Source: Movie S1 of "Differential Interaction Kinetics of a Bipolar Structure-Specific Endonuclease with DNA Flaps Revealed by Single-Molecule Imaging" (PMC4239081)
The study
The authors use total internal reflection fluorescence (TIRF) microscopy to study how single molecules of NucS, from the archaeon Pyrococcus abyssi, associate with and dissociate from synthetic flapped DNA fixed on a coverslip. It is an in vitro assay with no cells.

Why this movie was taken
It is a control for the surface preparation, captioned "Non-specific DNA binding", and is paired with a movie of specific binding. In the normal assay, glass is coated with biotinylated BSA and blocking reagent, then streptavidin, and biotinylated DNA labelled with Alexa 488 is injected; a DNA molecule held at the surface appears as a bright spot. The exact surface used in this control is described only in the supplement; presumably it lacks the specific biotin-streptavidin attachment. Single greyscale panel. Typical exposure is 100 ms and the camera field about 80 µm across, but the frame interval, scale and moment of DNA injection are not given for this movie.

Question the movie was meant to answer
Does labelled DNA attach to the surface other than through the biotin-streptavidin link, and if so, how much and for how long?

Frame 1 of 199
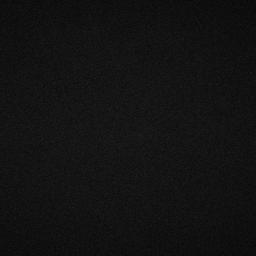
The system here is a protein-coated glass surface facing a solution of short, labelled DNA. In the full assay, biotinylated BSA and blocking reagent cover the glass, streptavidin bridges BSA to the biotin on each DNA, and NucS would later find and leave the flaps of the tethered molecules. The biotin-streptavidin bond is among the tightest non-covalent links known, so a DNA held by it should stay until its Alexa 488 bleaches. This control presumably removes that link and asks what remains: DNA is a polyanion that should be poorly held by glass and albumin, both negatively charged near neutral pH, but bare patches, cationic sites or exposed bases and dye could still catch it. The evanescent field excites only the first hundred or so nanometres above the glass, and free DNA crosses that layer in well under a 100 ms exposure, so only a molecule that stops there makes a spot.

At this moment the surface holds no detectable DNA: the field shows only faint, even background, without a distinct spot even in the close-up. The coating therefore adds little fluorescent contamination of its own. Whether DNA has yet arrived cannot be told, and compression could hide very dim single dyes.

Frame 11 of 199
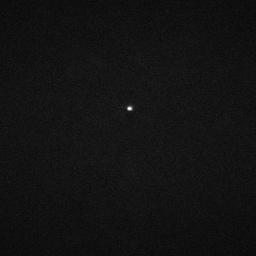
Labelled DNA, or something carrying the dye, has now reached the glass and been caught there: one compact, bright spot stands near the centre of an otherwise empty surface. It arrived one frame earlier and has brightened since without moving. Before it, two much fainter signals rose just above background at other sites and were gone within two or three frames, so the first contacts look brief. This is what weak adsorption would give: DNA meets the coating, is held for a moment by stray charge or hydrophobic contact, and diffuses away. Bleaching or blinking could also end such signals, although the dye would have to fail very quickly.

The bright spot is about seven times stronger than the faint ones and saturates the recording. A molecule held for a whole exposure collects more light than one that touches for part of it, but that alone is probably not enough here: no spot in the paired movie of specifically bound DNA is as bright. If illumination and display match, as the similar starting backgrounds suggest, this is more likely a small aggregate or a particle with several dyes than one DNA. Capture is so far rare.

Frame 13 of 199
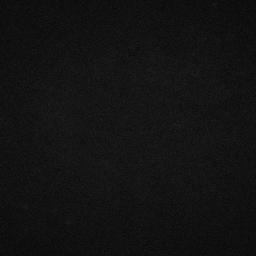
The coating has failed to keep the particle it caught. The bright particle sat at exactly the same site for one more frame, somewhat dimmer, and then vanished completely, leaving no weaker remnant, after three frames in all. Because it did not slide, it was truly held at one spot rather than drifting along the glass, but by contacts that probably broke soon after. Once released, it would diffuse out of the evanescent layer within one exposure, so it would disappear abruptly, and arriving and leaving partway through exposures could explain the dimmer first and last frames.

Bleaching of a single dye could look the same, but the particle was brighter than a single tethered DNA appears in the paired movie. If it carried several dyes, its loss in one step fits the whole particle leaving better than its dyes bleaching one by one. A second, very faint contact toward the lower left lasted a single frame. So far nothing stays as a biotin-streptavidin tether should, although without a frame interval these dwell times cannot be given in seconds.

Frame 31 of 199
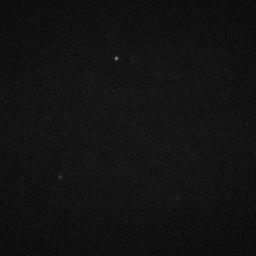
Labelled DNA is now touching the surface more often, and the coating shows two kinds of capture. Most contacts are still short: up to about six or seven faint or moderate spots share the field partway through, then most are gone a few frames later while others appear elsewhere. This turnover fits DNA arriving from solution and leaving weak, scattered contacts.

One dim particle at the lower left behaves differently. It stays at one site for 18 frames, is still there, and has grown about threefold brighter, which bleaching cannot do. It is probably held by several contacts at once or by a flaw in the coating, and has settled closer to the glass, changed its emission or gained a second DNA.

The brightest spot, in the upper half of the field, stays for six frames, vanishes for two, then returns at the same place with similar strength. Either one held dye went dark and recovered, or a sticky site released one DNA and caught another. The first possibility means that disappearance alone cannot prove release.

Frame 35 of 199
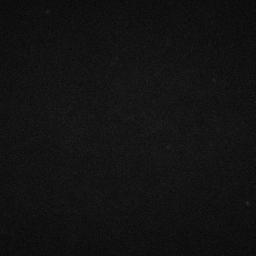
The surface loses most of its captured DNA almost together, then begins to catch new molecules. Between the second and third frames the moderate molecule toward the lower left and three fainter contacts vanish, and the bright particle falls about tenfold. The background stays even, so lost illumination is unlikely. Independent losses at this movie's usual rate would produce four in one step fairly often over a movie this long, so chance among few molecules is enough, although a brief flow or an uneven time step remains possible.

The bright site is not empty afterwards. A very weak but point-like signal stays there in each of the next frames, neither fading away nor moving. The DNA may therefore have remained with its dye in a dim state, or sits higher in the evanescent field; a new weak contact at the same flaw would look alike. The lower-left site, by contrast, goes dark.

A very faint particle below and to the right of the centre persists throughout, which supports a minority of firmer contacts. New faint contacts near the upper left and right edge last two or three frames, so DNA is still being captured, but little accumulates.

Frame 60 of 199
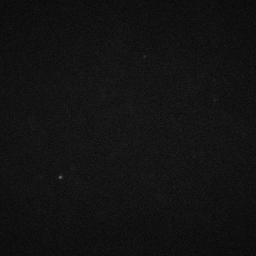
The surface keeps capturing and losing labelled DNA without filling up, and it does so repeatedly at the same few places. A handful of contacts at most are visible at once, three or so remain now, and many last only one view.

The upper-half site that held the brightest molecule earlier lights up again at the same position, to within about 0.1 micrometres if the field spans about 80 µm. It climbs from faint to very bright over five frames, drops almost to nothing in one, recovers to a moderate level, then goes dark. Bleaching alone cannot raise the signal. The very faint signal left there before the climb, and again at the drop, favours one retained DNA or small aggregate whose dye changes state, but a flaw catching successive molecules remains possible.

Two more used sites return. The upper-half site's right-hand neighbour, lit briefly before, is weakly occupied from mid-interval to the end with one short brightening. The lower-left site, which had held a dim particle for 19 frames, brightens sharply over the last views. Added DNA, dye recovery or closer contact would all fit.

The faint particle below the centre, noted earlier as persistent, is no longer detectable, so its firmer hold was also temporary, unless its dye bleached.

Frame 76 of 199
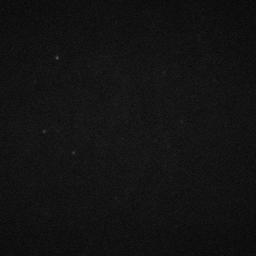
The coating keeps exchanging its DNA: at least two of the molecules visible at the start have left, and those now held sit at other sites. The surface therefore behaves like weak adsorption near a steady balance of arrival and loss, with three clear contacts and two or so very faint ones now, not progressive filling.

Two sites hold signal longer. The lower-left one dims sharply, stays through several views with uneven brightness, recovers a little, then goes dark before the end. Such fluctuation again suggests dye blinking, shifting contact or exchange of DNA, so its loss could be release or bleaching. Up and to the right of it, a second site shows a faint contact, goes undetected, then keeps a moderate signal to the end, as a sticky patch or a blinking, firmly held molecule would.

The left-hand contact now visible lies a few micrometres from one lost shortly before; a separate capture is likelier than sliding, since other held spots stay fixed. The weak upper-half molecule noted as stable has also disappeared.

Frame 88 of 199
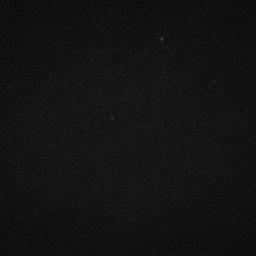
The surface releases or loses nearly all its captured DNA, stays almost bare for several frames, then begins catching molecules again. Two of the three clear contacts are gone within a frame and the third, toward the lower left, soon after, having been lit for about 11 frames. Its loss need not mean release: in the paired movie of specifically bound DNA, a fifth to a third of the spots also go dark within 10 frames, so a tethered molecule could end this way by bleaching. The background remains even, so the near-empty surface probably reflects few arrivals and short dwell times.

Recapture is sparse. Faint contacts at the right edge, right side and lower right each appear in essentially one view. A weak one near the centre lasts through the last two, and a brighter molecule is newly held in the upper half at the end.

A very faint site in the upper right half is seen early, lost, then faintly visible again at the same place, probably a sticky flaw or a blinking held dye. With so few molecules, such a lull can be chance, but it shows that little DNA accumulates on this coating.

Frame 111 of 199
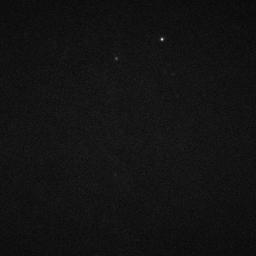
The coating shows DNA again at spots it had already used. The molecule held in the upper half at the start keeps its place almost throughout: its signal flickers, all but disappears for two frames mid-interval, and returns at the same position. Near the end it triples in a single step. So short a gap at a fixed point fits a retained DNA whose dye blinked, though quick recapture by a flaw is possible. The step up fits a second DNA joining, closer contact or a change in the dye; bleaching could not produce it.

A second molecule has been lit for three frames to its lower left, about 16 micrometres away if the field spans about 80 µm. It sits exactly where the brightest contact of the early movie was, after more than 50 frames in which that site showed no signal. With so few contacts on the whole surface, two random captures landing on one spot would be unlikely, so this is either a flaw recapturing DNA or a molecule retained through a very long dark state.

Elsewhere DNA still touches and leaves. Two faint molecules on the left side last six or seven frames each, and others appear only briefly. Occupancy stays at a few molecules, so DNA shows no build-up, and retention seems concentrated at rare sites.

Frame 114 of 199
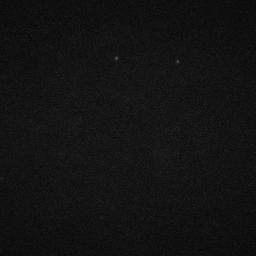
The coating lets go of its brightest DNA, or the dye goes dark, and within the same step it holds another molecule elsewhere, so occupancy stays near two clear contacts. The bright particle keeps its full signal for one more frame, drops to a trace at the same site, and is then undetectable. Such a steep fall fits release early in an exposure; near-complete bleaching partway through it would leave the same trace. Several dyes bleaching independently would have faded in steps, so a single emitter failing, or the whole particle leaving, fits better. Its brief earlier dropout means it may also have blinked.

The new, weaker contact lies to the lower right and holds for two frames. The released DNA could have diffused there and been caught again, but a fresh arrival from solution is likelier.

The moderate molecule to the left, at the site that held DNA early in the movie, stays fixed, brightens, then dims to about its starting level. Bleaching cannot explain the rise; dye photophysics, shifting contact or brief capture of a second DNA could.

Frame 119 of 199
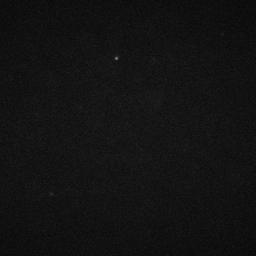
The coating loses one of its two clear contacts and keeps the other. The newer molecule, at the right, is gone one frame later without a trace or a shift, so its hold lasted only about two frames, as weak adsorption would allow; bleaching is possible but would have had to come quickly.

The molecule to its left stays at exactly the same site throughout, now held for at least nine frames since it was first noted, and it grows brighter over several frames before levelling off. Bleaching would only dim it, so its dye has probably moved closer to the glass or changed its emission; a second DNA joining would more likely give a sharp step. Its fixed position suggests several contacts or a flaw in the coating.

Elsewhere, DNA touches only briefly: a faint contact near the lower edge lasts one frame, and two others, lower left and upper right, have only just appeared. One firm hold among fleeting ones still means no build-up.

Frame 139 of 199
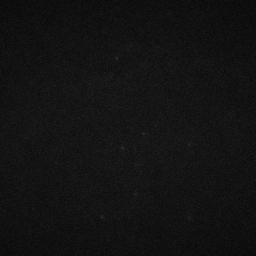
The surface loses its most firmly held molecule, goes nearly bare, then catches several new ones at once. The DNA at lower left brightens, holds five frames in all, and vanishes; the long-held DNA in the upper half fades over the next few frames and is gone two frames later still, after 17 frames. A contact roughly 11 micrometres from the upper-half site (if the field spans about 80 µm) cannot be the same DNA caught again, because it was already faintly lit while the first was still in place. One that appears about 5 micrometres from the lower-left site, a few frames after that loss, is probably a fresh capture too. A very faint neighbour to the right of the upper-half site stays through most of the lull, so a weak but durable hold is still possible.

After about eight frames without even a trace, the upper-half site lights up again at exactly its old position, much more weakly, and keeps that signal to the end. A site near the lower edge likewise shows DNA, goes undetected, and shows it again. Repeated signal at fixed points strengthens the case for sticky flaws, though a blinking dye on retained DNA would look alike.

The final view holds about seven faint contacts, most of them new. Random arrivals could cluster this way, as could a brief flow, so this is not yet build-up.

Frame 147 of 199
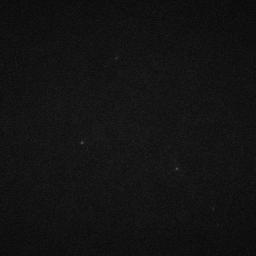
The burst of captures does not become build-up: most of the seven or so molecules are gone by the next view, as brief, weak contacts would be. The lower-edge site keeps its DNA for that view, then loses it by the following one. Coincident random arrivals or a short flow therefore still explain the burst.

The upper-half site is the exception. It shows signal in every view at its fixed position, brightening briefly and then dimming again. This adds weight to a locally sticky flaw, although one held, fluctuating dye and rapid exchange of DNA would look alike.

Capture then resumes around it. A molecule left of centre goes from barely detectable to clear over about four frames without moving, so bleaching is not what shapes its signal; closer contact with the glass, dye photophysics or added DNA could. Its neighbour near the centre lasts only about three frames, and a new molecule has just been caught to the lower right. Occupancy is back to about four contacts, with turnover still outpacing retention.

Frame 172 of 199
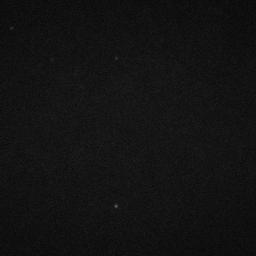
The coating keeps DNA at one site while exchanging almost everything around it. The upper-half site shows signal almost without a break at an unchanged position, weakening once to the limit of detection for a single frame and recovering. This phase has now lasted 38 frames, far longer than most contacts. It fits either one DNA gripped by a flaw, with its dye fluctuating, or repeated capture too quick to leave a gap; a rare true tether cannot be excluded. Its signal is several times weaker than that of most DNA in the paired specific-binding movie, although some molecules there also drop to such a dim level and stay there.

The other molecules present at the start are soon gone. The lower-right one is lost in the next frame, and the left-of-centre one that had brightened keeps its full signal for one frame more, then vanishes in one step. Their successors are mostly brief. A brighter molecule toward the upper right lasts three frames, a few micrometres from a weaker site that shows signal before and after it. That site and one near the centre each light up again at the same point, adding support for sticky flaws or blinking dye.

By the end a clear molecule below the centre and a weaker one near the upper left are newly held. Occupancy remains a few molecules, so non-specific capture persists without accumulating.

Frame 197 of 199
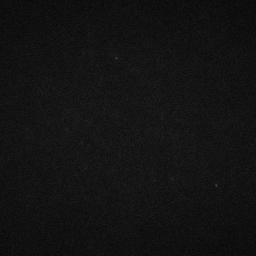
The coating now holds three molecules well beyond a fleeting touch, then loses two of them, ending with two clear contacts. The upper-left DNA keeps its place for 18 frames before disappearing; the one below the centre lasts 22, brightening about sixfold and fluctuating before it settles lower and is lost in one step. Their staggered losses fit independent release or bleaching, and the rise in brightness again points to changing contact, dye photophysics or exchange.

The upper-half site still shows its signal, nearly vanishing for a frame midway before recovering, and this phase has now lasted about 63 frames. That recovery fits a fluctuating dye or a refilled flaw, and still does not identify a true tether.

A site near the centre that had caught DNA several times before is lit again for about six frames, goes dark, and shows once more, so it joins the few places where signal recurs. Around these sites, weak contacts toward the right appear only briefly, while a new molecule at lower right holds for seven frames and is still present. Late in the movie, non-specific capture therefore remains sparse and mostly temporary, with a rare long-lived minority and no accumulation.

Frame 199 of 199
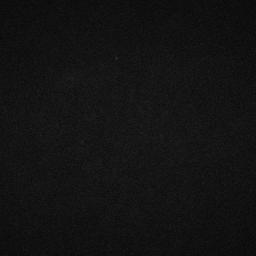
The coating loses its newest clear contact and ends the movie with one, the long-lived upper-half site. The lower-right molecule, held for eight frames, weakens without moving and is undetectable a frame later. This fits release partway through an exposure, though bleaching or blinking could look the same. The upper-half DNA keeps its place but is dimmer in the last frame; given its earlier recoveries, this need not be the start of its loss. A very faint contact to the lower right of the centre is lost at once, and one or two barely detectable signals left of centre may be new arrivals.

Taken together, labelled DNA does stick without the presumed specific link, but only about three molecules at a time on average, mostly briefly and without accumulating. The paired specific-binding movie gives the contrast: its surface fills steadily and ends with roughly 165 bright spots in a field of the same size. Single spots are harder to tell apart. A few non-specific holds outlast many tethered ones, whose signals are gone in about half of cases within 20 to 30 frames, probably by bleaching. A persistent spot therefore cannot by itself prove biotin-streptavidin attachment; the dense population can. Without frame times, dwell times stay in frames, and bleaching keeps them from measuring release alone.

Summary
A protein-coated surface faces dye-labelled DNA in solution. Free DNA crosses the thin evanescent layer too fast to register, so a spot marks a molecule held against the glass. No frame interval is given, so times are in frames. The surface is bare in frames 1–4. Faint contacts begin at frame 5, and a bright particle is held for frames 10–12 (gone by 13). From then on DNA arrives and leaves, with none to about seven contacts visible at once and about three on average. A lull (within 76–88), a near-empty moment (frame 128) and a burst of faint captures (frame 139) are compatible with chance among few molecules. Of about 210 contacts counted, some 85% last three frames or fewer, as weak adsorption would give, and roughly 14 last ten or more. Signal recurs at a few fixed points. One upper-half site is lit in frames 21–26, 29–32, 37–54 and 109–125, and from 135 to the end, with dark gaps of up to about 50 frames. Occupancy in the last frames is no higher than early on, so DNA does not accumulate.

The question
Largely answered for how much. If this surface lacks the biotin-streptavidin link, as presumed, labelled DNA does attach without it, but sparsely: none at frame 1, about five mostly faint contacts at 35, about seven at 139, one clear contact at 199. In the paired specific-binding movie, bright spots accumulate from about frame 40 onward to roughly 165 in the last 20 frames, against three or four here. If DNA concentration, illumination and field match, the non-specific background is therefore a few percent or less of specific binding.

How long is only partly answered. Most attachments are brief (frames 11–13, 111–114, 139–147), while a lower-left site (14–32), two late molecules (168–185, 170–191) and the upper-half site (135–199) last much longer. Tethered spots in the paired movie lose their signal in about half of cases within 20–30 frames, so bleaching limits what either movie can say about release. Dwell times cannot be given in seconds; injection time and concentration are unknown, and the dimmest contacts may be missed.

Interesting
1. Retention recurs at fixed points. The upper-half site relights at the same position, within about 0.1 µm if the field is about 80 µm wide (frames 21, 29, 37, 109, 135), and the lower-left site does so too (14–32, 56–72). Some pauses keep a faint point-like signal (frames 34–38), which suggests a retained molecule in a dim state; others show none even when averaged (55–108, 126–133), which suits recapture by a flaw or a very long dark state. Confidence is high for the recurrence, low for the cause. Washing out free DNA would help: recapture should stop, blinking should continue.

2. Some fixed spots brighten before fading (39–43, 109–112, 170–182), and peak brightness varies widely. Bleaching alone cannot explain the rises; closer contact with the glass, added DNA or dye photophysics could. The particle of frames 10–12 outshines every spot in the paired movie, so it was probably an aggregate or held several dyes, while most other contacts are several times dimmer than tethered DNA. Confidence is moderate. Counting bleaching steps, filtering the DNA and two-colour DNA mixtures would separate these.

3. Contacts seem to form brief and long-lived classes, perhaps single weak contacts versus multiple contacts or defects. Confidence is low, given few long events. The dye itself may matter: in metal nanoapertures, the charge and hydrophobicity of the dye set whether labelled DNA stuck, Alexa 546 and 647 stuck very little, and albumin did not fully prevent sticking of a hydrophobic dye (PMC7089978); Alexa 488 was not tested there. Dwell-time distributions at several laser powers and salt concentrations, with other dyes and with blunt versus flapped DNA, would separate bleaching from release and show what makes the contact.

